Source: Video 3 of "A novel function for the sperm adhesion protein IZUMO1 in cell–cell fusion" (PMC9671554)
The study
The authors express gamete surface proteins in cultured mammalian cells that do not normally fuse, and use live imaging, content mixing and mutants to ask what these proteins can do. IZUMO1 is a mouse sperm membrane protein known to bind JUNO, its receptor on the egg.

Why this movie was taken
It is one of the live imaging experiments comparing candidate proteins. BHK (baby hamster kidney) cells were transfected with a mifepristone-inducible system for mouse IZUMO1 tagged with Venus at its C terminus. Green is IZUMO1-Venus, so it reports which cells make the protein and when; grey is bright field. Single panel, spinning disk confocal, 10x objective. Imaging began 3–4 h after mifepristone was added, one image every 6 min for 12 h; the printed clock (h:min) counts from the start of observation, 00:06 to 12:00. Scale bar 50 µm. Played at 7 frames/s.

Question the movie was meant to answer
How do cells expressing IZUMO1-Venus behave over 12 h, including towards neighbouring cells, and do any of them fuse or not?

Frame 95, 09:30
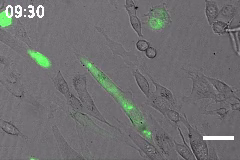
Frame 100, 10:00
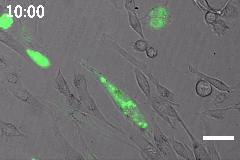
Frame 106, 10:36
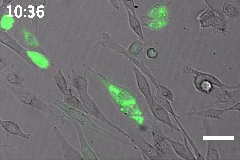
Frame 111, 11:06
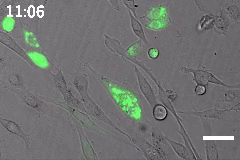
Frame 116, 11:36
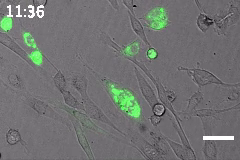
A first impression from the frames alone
The Venus band could be an IZUMO1-rich contact, which would put true fusion at about 10:36–10:54 instead of 09:30. Seen: from 09:30 a bright transverse band forms and by 10:18–10:36 spans nearly the full width of the body. Diffuse Venus is stronger above it than below. By 10:48–10:54 the band breaks up and clumps occupy both halves. Known: IZUMO1 can concentrate at contact sites with JUNO-bearing membranes. Inference: the notes favour Golgi/ER capping the lower nucleus, but a full-width band with unequal signal on its two sides that then disappears also fits two tightly apposed cells with IZUMO1 gathered at their interface, merging about an hour after contact. If so, contact, IZUMO1 accumulation and merger would be separable steps.

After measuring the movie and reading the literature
Bright sperm-protein band is probably internal, not contact
In the one merging cell pair filmed, the bright band of the sperm protein IZUMO1 grows beside one nucleus, that nucleus's far side brightens almost as much, and 4 of 5 other cells show similar patches, so it is probably protein inside the cell and gives no reason to date the merger an hour later.

The claim needs an organelle marker, a content dye in one partner, z-sections or bleaching. None exists, so neither the band's compartment nor the merger time is directly tested. What follows rests on one pair in one recording.

The band is real: it appears at 09:24-09:30 and is nearly full width from about 09:42. Signal above and below it does differ, but the ratio reverses, from 0.72 at 09:18 to 1.73 at 09:42, then declines to about 1.0. A ramp fits the decline far better than a step. The ramp does end at 10:42, within the proposed merger window, and slow mixing would also be gradual, so this measurement cannot decide. The band itself does not vanish; its streak persists while surrounding clumps brighten and clip.

The most useful test compares the two ends of the lower nucleus. Before contact they are equally bright. Afterwards the end facing the partner rises to 2.68 times the nucleus, but the free end also rises, to 2.27. Thus most of the brightening is not specific to contact. A contact-side excess of 10-25% appears from frame 95 and is unexplained. The signal also stays beside the nucleus as it moves, and joins the band without a break. Of five other Venus cells, four show patches beside the nucleus and one a ring; all five later form clumps. Most have neighbours, so they are imperfect lone-cell controls.

Bright field is less decisive than it first seemed. A line at the band is weaker than this pair's own cleavage furrow, but exceeds both flanks in 4 of 12 frames, and the furrow becomes faint by frame 38. A thin membrane could be missed. The fluorescence minimum of the bridge lies 27-38 um from the growing band, though a bright-field bleb lies closer.

I read the band as intracellular IZUMO1-Venus beside the lower nucleus, compressed between approaching nuclei, at about 80%. Venus-tagged IZUMO1 in ER-like structures is known in COS-7 (PMC4660202). Contact accumulation in BHK is known with JUNO-bearing partners and is lost in a binding mutant (PMC9187738).

The paper pictures the banded stage in Fig. 3A without comment and places mixing at 9:00. That time is also an inference, because both cells already make the reporter. Reviewers questioned whether the sisters had fully separated. The movie neither fixes the moment of merger nor supports delaying it.

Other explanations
1. IZUMO1 gathered at a closed contact, merging about 10:36-10:54: about 8%. For: full-width band, 10-25% contact-side excess after frame 95, ratio plateau at 10:42, weak bright-field line in 4 of 12 frames. Against: the free pole brightens nearly as much; the band adjoins the nucleus; published interface accumulation needs a JUNO-bearing partner. None was added here, though endogenous hamster JUNO is not excluded.
2. Secretory compartments of both cells gathering after fusion: may add to the main reading (about 30%) and could explain the contact-side excess. For: upper nucleus and dark granules arrive by frames 100-109. Against as sole cause: the lower cell's pole is already bright before contact.
3. Overlap of one cell on the other, or display saturation, as main cause: about 7%. Few pixels clip when the band first appears (20-26 at frames 94-95).
4. A separate issue, whether the pair truly fused: a residual tether may have reopened. A thin link is visible to about frame 71, none resolved at 72-86; raised by reviewers and not settled here.

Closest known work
Nearest: PMC4660202 (opened): in COS-7, IZUMO1-Venus in ER-like structures recovers only 5.5% after bleaching versus 53% at the plasma membrane; the VNC155 split construct accumulates juxtanuclearly. Same: intracellular pools of Venus-tagged IZUMO1. Differs: COS-7, no cell-cell fusion.
PMC9187738 (opened): live BHK; IZUMO1 accumulates at 47% of 53 contacts with JUNO cells, 7% of 59 with beta-hairpin-deleted IZUMO1, and 0% of 45 with W148A. Same: BHK, inducible C-terminally tagged IZUMO1. Differs: JUNO partner, adhesion rather than fusion.
PMC10883674 (opened): sperm-induced fibroblast fusion; no band in passages read.
PMC2737311 (not opened): stacked ER from overexpressed protein; background.
Left as new: only the band's position and timing in this one pair, with no new mechanism shown.

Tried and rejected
My earlier argument that a special patch existed before contact was weakened by the pole comparison: both poles were equally bright. My earlier statement that band bright-field contrast never exceeds the rest of the body was wrong frame by frame (4 of 12 exceed both flanks). 'Lone cells' was too strong: most have neighbours. Band-width fraction became unreliable after frame 108. Bridge tracking after frame 95 picks the tail and is unused. Granule crossing overlaps the nuclei and cannot prove open cytoplasm. EFF-1 movie cannot test the band. Not runnable: organelle marker, content transfer, bleaching, z-stack.

